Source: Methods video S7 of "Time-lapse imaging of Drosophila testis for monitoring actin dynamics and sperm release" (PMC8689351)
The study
A protocol for confocal time-lapse imaging of intact adult Drosophila testes ex vivo, dissected and stuck on poly-L-lysine-coated coverslips in PBS, to follow spermatid maturation and release, including under drug treatments.

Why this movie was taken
It shows how drugs can be applied during imaging. Testes from sqh::utr-GFP/+; protB-dsRed/+ males are mounted in DMSO (control) or in 200 µM Rockout, a Rho kinase inhibitor, just before imaging. Green is Utrophin-GFP, which binds F-actin; red is ProtB-dsRed, which marks the bundle of mature spermatid heads (nuclei bundle). The F-actin around the heads is called the actin cap. The file opens with a title card, "Video S7A DMSO Control Treatment"; a Rockout part presumably follows with its own card, but this is inferred from the caption. A clock in minutes is printed and may restart for each part; the last usable frame reads 15 mins. The protocol suggests about 30 s between frames for actin caps; the interval here is not stated. Scale bar 5 µm.

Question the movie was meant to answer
How do the actin cap and the spermatid head bundle look and behave over time in DMSO and in Rockout?

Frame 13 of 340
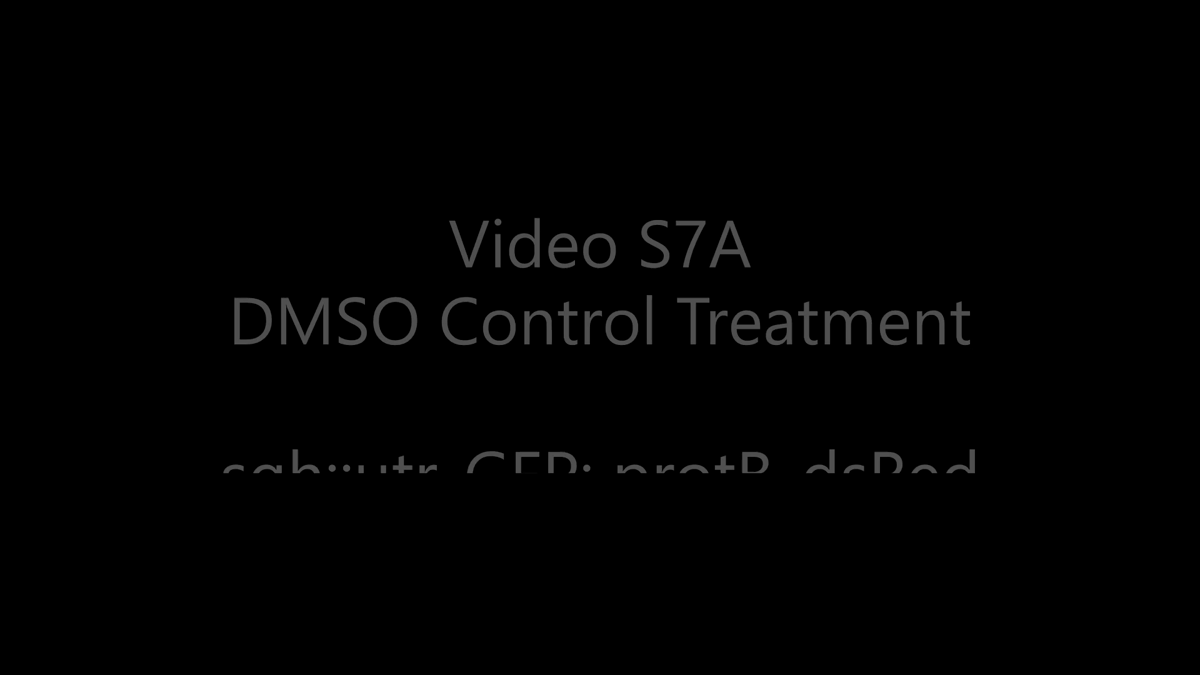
The system is a cyst near the base of the adult Drosophila testis: sister spermatids, normally 64, enclosed by two somatic cells, the head and tail cyst cells. Once the spermatids have individualised and coiled, their needle-shaped heads lie bundled in deep folds of the head cyst cell's membrane. That cell builds F-actin around the heads, the actin cap. Other work indicates that the cap is mainly somatic, reacts when a head pushes into the cell, and includes an actomyosin "clamp" built through Rho1, formins and Rho kinase, which keeps the heads together until release.

Rho kinase promotes myosin II activity by raising phosphorylation of its regulatory light chain, Sqh, so Rockout should test whether contractility maintains the cap's shape and the bundle's tightness. A looser cap or splayed heads would be a reasonable prediction, not yet a result. Utrophin-GFP reports where F-actin is but not tension or myosin activity, while ProtB-dsRed, a protamine on the compacted sperm chromatin, reports how the nuclei are arranged.

No living tissue is visible yet: the card announces only the DMSO control and the genotype, so the state of cap and bundle is unknown. This control will show how much they change with solvent, dissection and imaging alone.

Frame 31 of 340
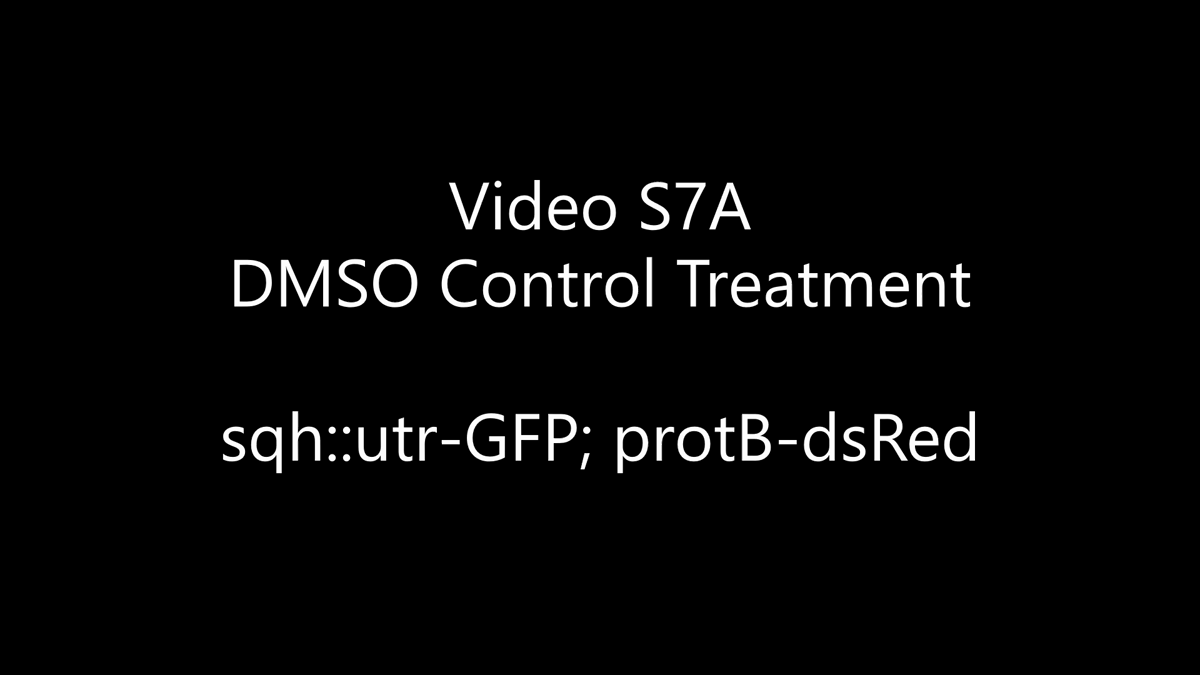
No testis tissue has appeared yet, so the cyst's behaviour in DMSO is still unknown; only the title card has finished coming up, and no experimental time can be read from it.

The full genotype, sqh::utr-GFP; protB-dsRed, does affect how the coming images can be read. Here sqh is the promoter driving the actin probe, so the GFP follows F-actin and not the myosin light chain that Rho kinase regulates. Because the sqh promoter is broadly active in fly tissues, Utrophin-GFP probably labels F-actin in other cells of the testis as well as in the head cyst cell. The actin cap will therefore have to be recognised by its position around a ProtB-dsRed-marked head bundle, and the GFP signal alone cannot prove which cell made the filaments.

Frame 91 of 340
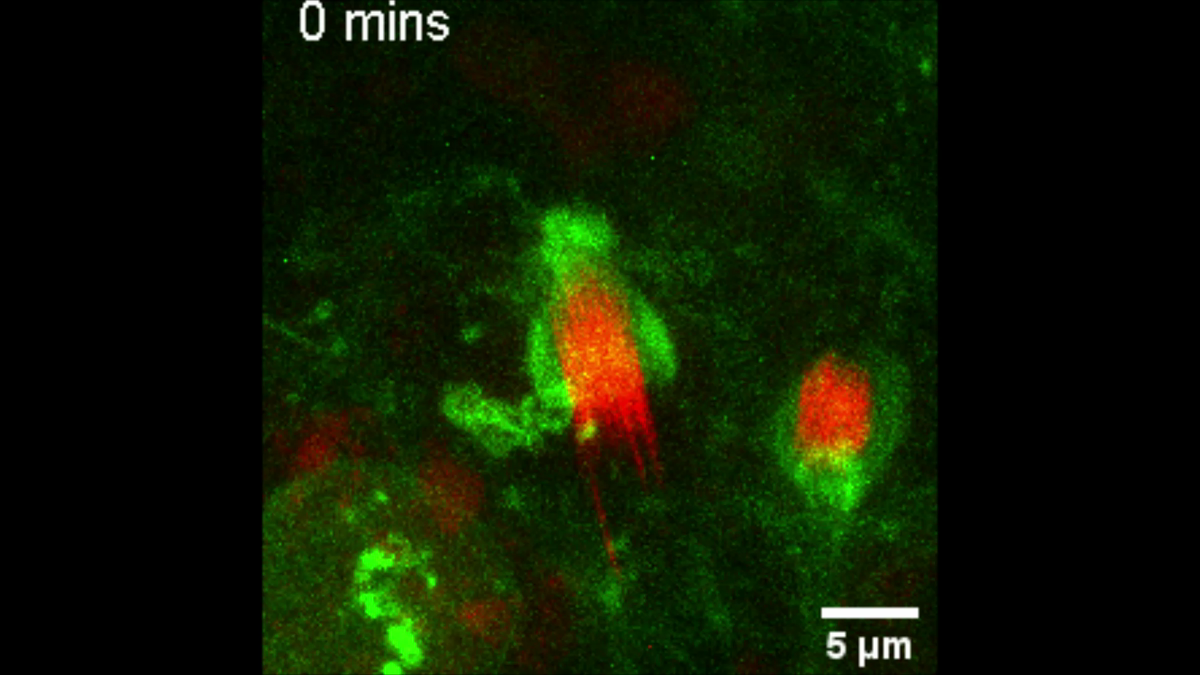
In this DMSO-treated testis, two spermatid bundles are each held in an F-actin cap, as expected of coiled-stage cysts awaiting release. In the central cyst, Utrophin-GFP is densest over one end of the ProtB-dsRed-marked heads, probably their tips, and continues down both flanks, while the opposite, presumably tail-facing, ends lie bare. The head cyst cell would thus grip the bundle like a sleeve, with actin possibly entering the folds between heads where the signals overlap.

The neighbouring bundle is compact, faces roughly the opposite way and has a fainter surround; it probably belongs to a separate cyst, and its shorter appearance may reflect the optical section.

The central bundle is not perfectly aligned: several heads jut from its tail-facing end and one trails several micrometres behind. Since this is 0 min in the control, loose heads alone cannot be read as a Rockout effect. An actin-rich lobe beside the cap might be a cyst-cell protrusion, but its origin is unclear. No dynamics can be judged yet.

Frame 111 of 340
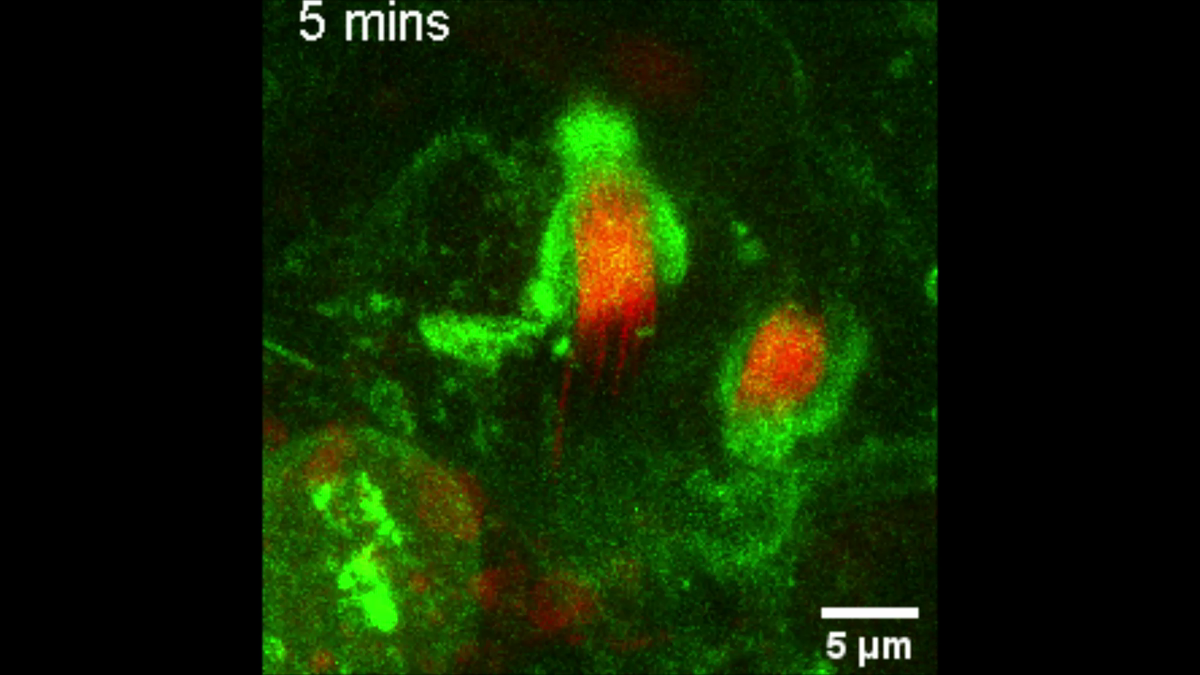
In DMSO, both head cyst cells keep hold of their spermatid bundles through the first 5 min. The central ProtB-dsRed bundle has about the same width, its tips still sit under the dense actin, and its tail-facing ends remain bare. The cysts themselves move by several micrometres, by different amounts, and the bundles also tilt. This suggests tissue shifting or deforming, perhaps through muscle-sheath contraction or settling on the coverslip, rather than heads leaving their caps.

The trailing head is still outside the main bundle. It swings through a larger angle than its sisters but neither rejoins them nor clearly falls further behind, so it is probably only loosely held.

Utrophin-GFP is brighter at the cap's tip, along its flanks and in the side lobe, and the neighbour's sleeve is more distinct. New actin assembly is possible, but the focal plane probably shifted too, since unrelated structures also changed. The lobe stays joined to the cap's flank by a thin strand, which slightly favours a cyst-cell extension.

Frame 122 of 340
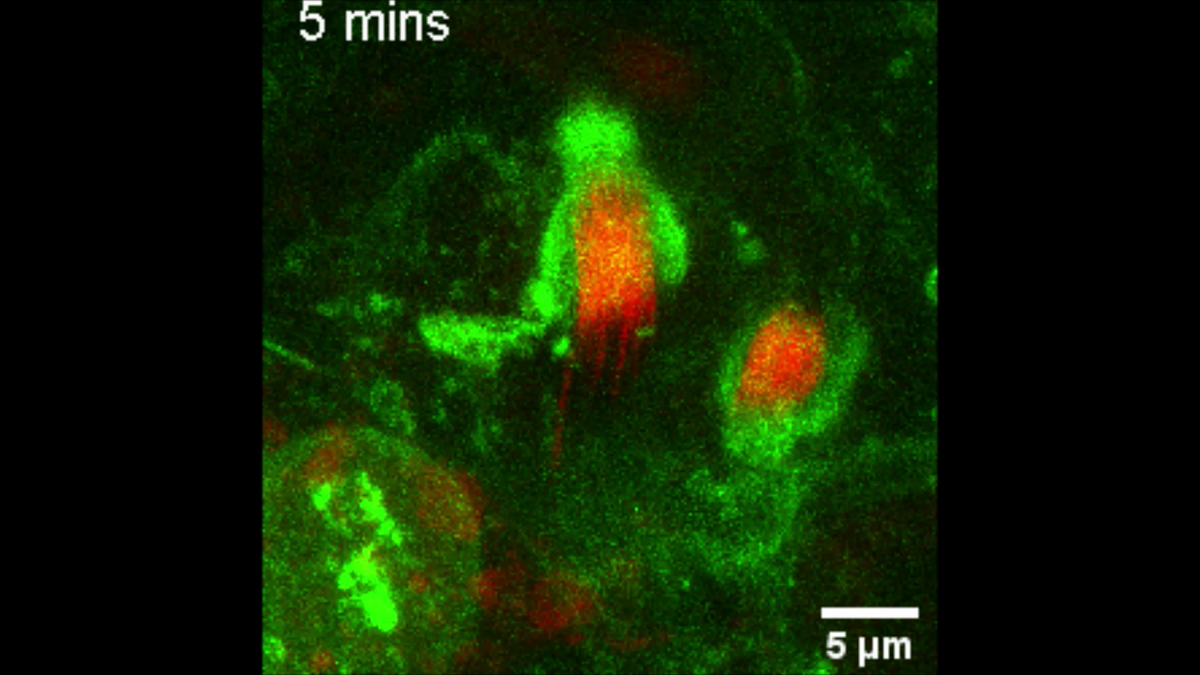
Neither head cyst cell nor its spermatid bundle can be said to have changed, because no biological time has passed: the clock still reads 5 min and even the fine grain of the Utrophin-GFP and ProtB-dsRed signals is the same, so this is the same recorded moment held on screen. The identical caps and the unmoved trailing head therefore add no evidence that the control is stable, or that actin turnover in the cap is slow.

The hold suggests that the movie shows a few widely spaced time points, possibly about 5 min apart. Actin caps can remodel within a minute or so in other recordings of this tissue, so a brief actin surge or a head slipping and being recaptured could fall between time points unseen. The comparison with Rockout would then rest mainly on slower outcomes, such as lasting loss of cap actin or splaying of heads.

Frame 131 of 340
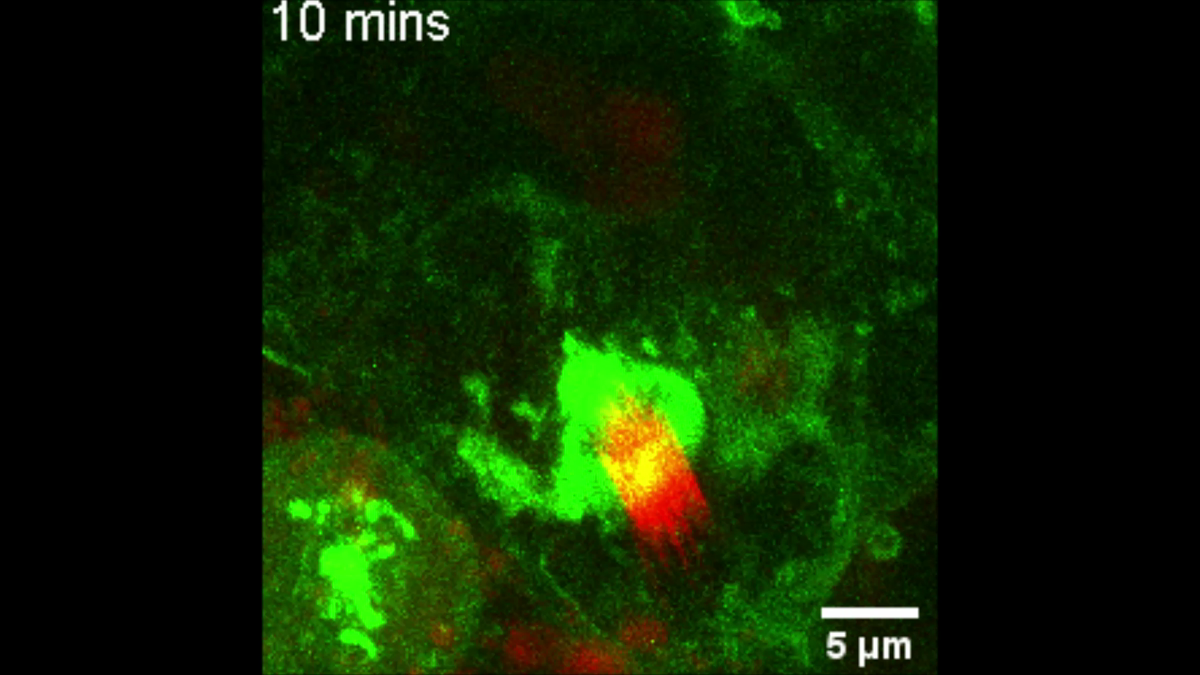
Between 5 and 10 min the DMSO-treated head cyst cell keeps its grip on the central bundle while the cap becomes much denser and broader. Cap and heads retreat together by about 11 µm, mainly tailward along the bundle's own axis, and tilt by some 20°. The neighbouring bundle shifts only about 1 µm and the large round cell hardly moves, so this is local displacement within the tissue and not whole-testis drift; what pulls or pushes the cyst is not shown.

Utrophin-GFP now fills a thick, lopsided hood over the tips and one flank, and overlaps the heads midway along the bundle, perhaps as actin in the folds between them. The cyst cell may have assembled actin as the heads shifted, but actin in the unrelated round cell brightens too and the neighbouring bundle has faded, so a focus change or a tissue-wide rise could contribute; the saturated signal cannot be quantified fully.

ProtB-dsRed shows the heads still tight, and the trailing head remains as a faint streak behind them. The lobe still joins the cap's flank, further favouring a cyst-cell extension. Marked cap change therefore occurs without Rockout.

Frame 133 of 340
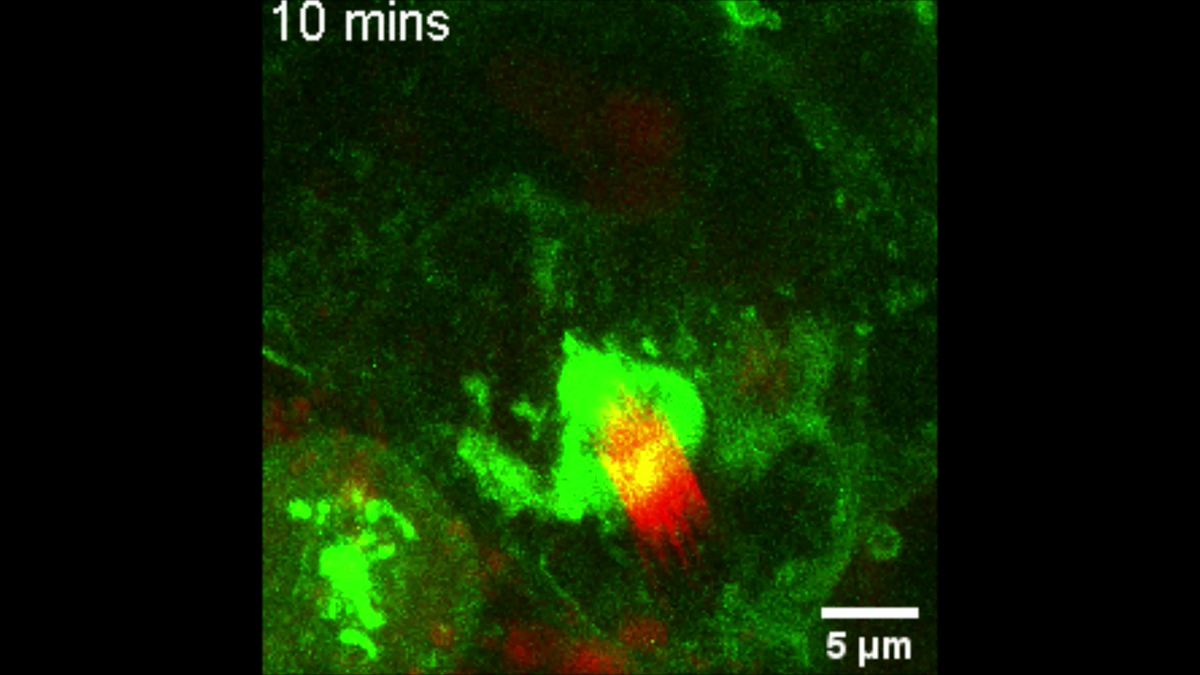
The head cyst cell and its spermatid bundle show no change because this is still the same 10 min moment held on screen: the clock and even the grain of the Utrophin-GFP and ProtB-dsRed signals are the same. The dense hood therefore cannot be called a stable plateau; in the living cyst it may have been still growing, steady or already shrinking.

The clock readings so far (0, 5 and 10 min) support the earlier guess of time points about 5 min apart. The large thickening of the cap thus rests on a single step, too coarse to tell gradual actin assembly from a brief surge, or to say whether the cap thickened before or after the bundle retreated. The trailing head is still there, only fainter, so the cyst cell has neither drawn it fully into the bundle nor clearly let it go. The next DMSO time point should help: a cap that stays thick would be compatible with reinforcement, while thinning would suit a transient response or a focus change.

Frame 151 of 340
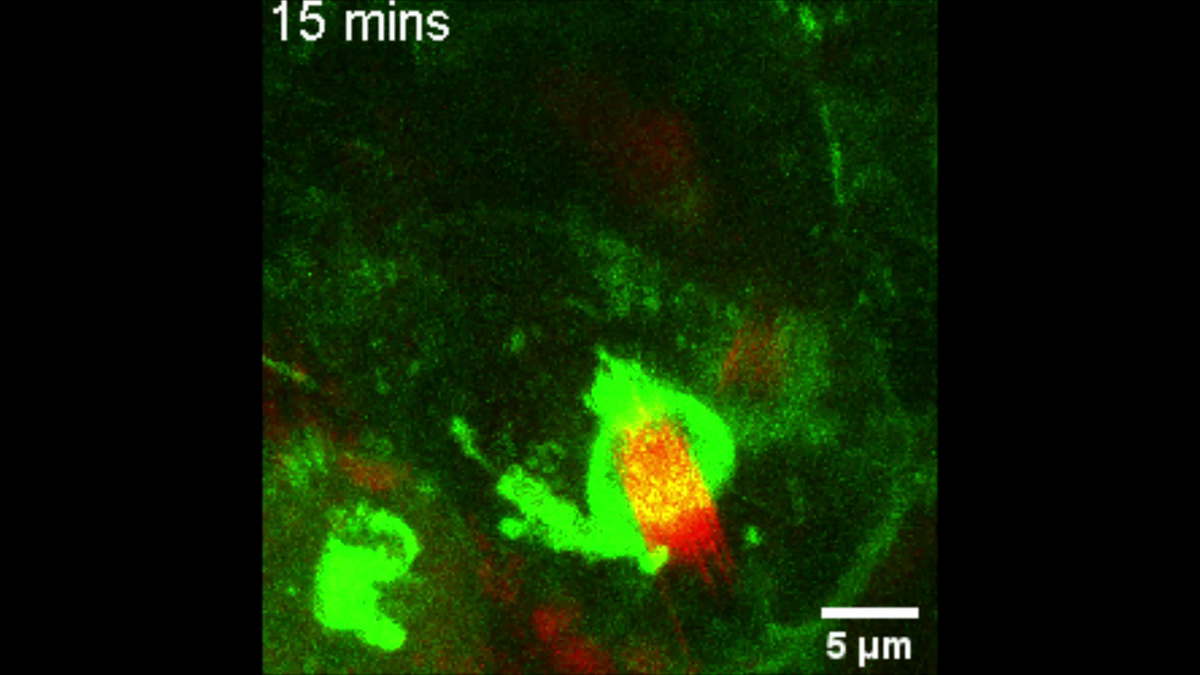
The DMSO-treated head cyst cell still holds the bundle tightly at 15 min, and its cap is again thick. Dense Utrophin-GFP at two successive time points could mean lasting reinforcement or two separate surges. The bundle shifts only 1-2 µm with little tilt, so dense actin is present even when the heads have moved little since the last time point.

The cap is now more even, wrapping both flanks, and actin overlaps the ProtB-dsRed signal along more of the bundle, probably in the folds between heads. A faint streak reaches ahead into the hood, possibly one or a few heads pressing deeper.

The lobe, now brighter and broadly continuous with the cap's flank, bears a thin, knob-ended process, further supporting a cyst-cell protrusion. Dense actin in the round cell nearby has spread further, roughly fourfold since 0 min, so part of the cap's rise may reflect focus or a response of the whole explant and not a reaction to the heads.

The trailing head, faint at 10 min, is clearer again at much the same place relative to the bundle, so a change of plane probably explains its dimming; it has been neither recaptured nor lost.

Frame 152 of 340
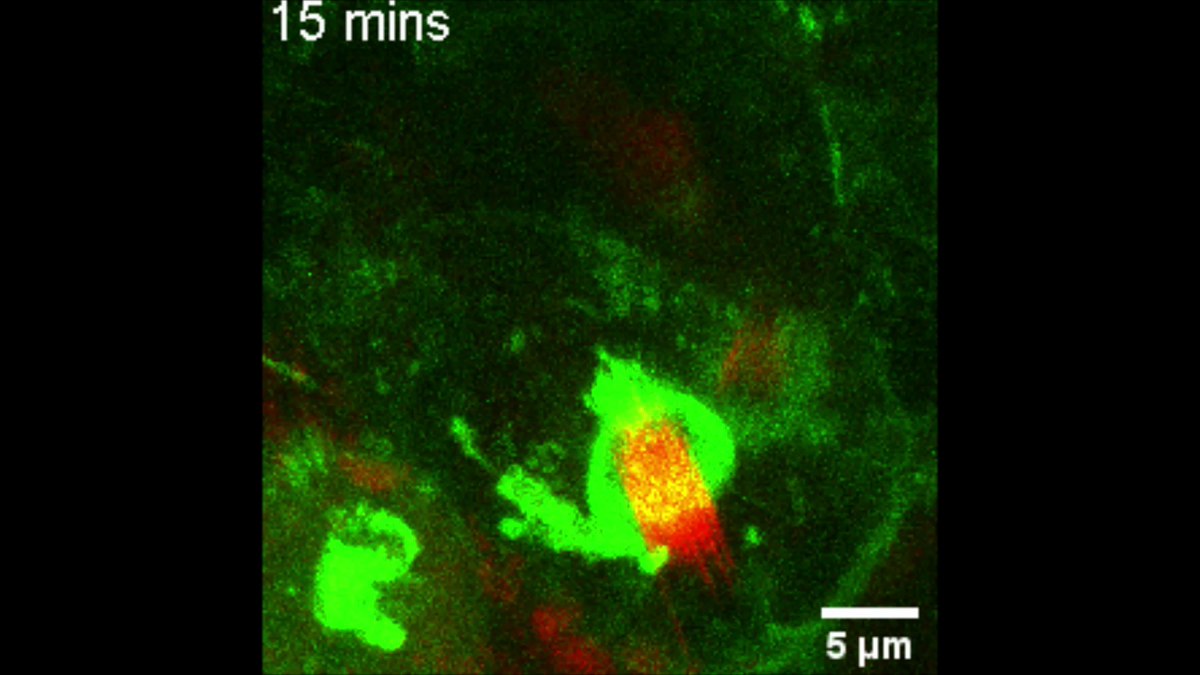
The head cyst cell and its spermatid bundle have not visibly changed: this is the same 15 min moment held on screen, with the clock, the cap, the side lobe and even the grain of the Utrophin-GFP and ProtB-dsRed signals unchanged. The thick cap, tight heads and trailing head therefore gain no further support as stable features.

If this cap can remodel within a minute or so, as in other recordings, nothing here can tell one sustained build-up from two surges with a dip between them.

What the control does show is limited but useful. In DMSO, the bundle stays compact and sheathed at every sampled time from 0 to 15 min, while Utrophin-GFP around the heads at least doubles and the cap changes shape. For Rockout, persistent splaying of heads or loss of the sheath would be more telling than a change in cap brightness, because actin brightness in this preparation also rises in a cell that holds no heads in view.

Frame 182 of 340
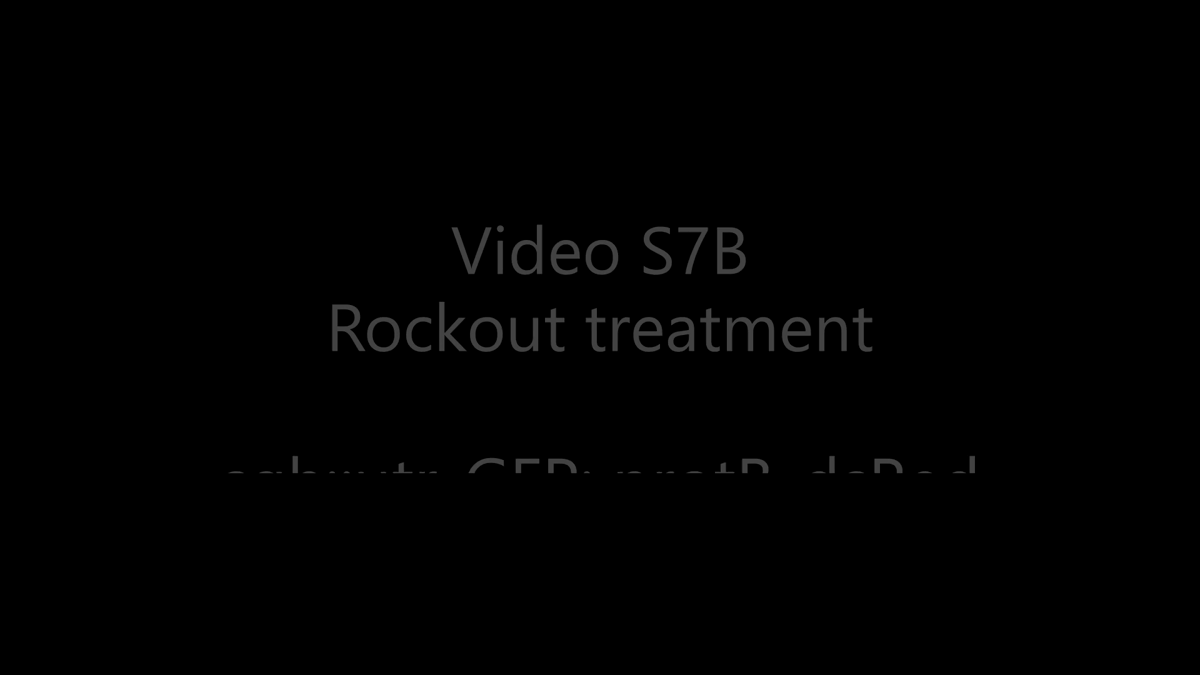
No cyst is visible in this frame, so the response to Rockout is still unknown. The card only confirms that a Rockout part follows, with what can be read of the genotype matching the control. The DMSO bundle was last seen at 15 min, still compact and sheathed.

The next cyst will presumably come from a different testis, so its cap and bundle cannot be treated as a later state of the control. Because the drug is added just before imaging, its 0 min view may already include some inhibition, depending on how fast Rockout crosses the muscle sheath.

Rho kinase also acts through LIM kinase, which restrains the actin-severing protein cofilin. Inhibition could therefore weaken myosin contraction, speed filament loss, or both. Splayed heads in a still-dense cap would fit lost tension, whereas a thinning cap would fit lost filaments, though one cyst could not prove either, and 200 µM may affect other kinases.

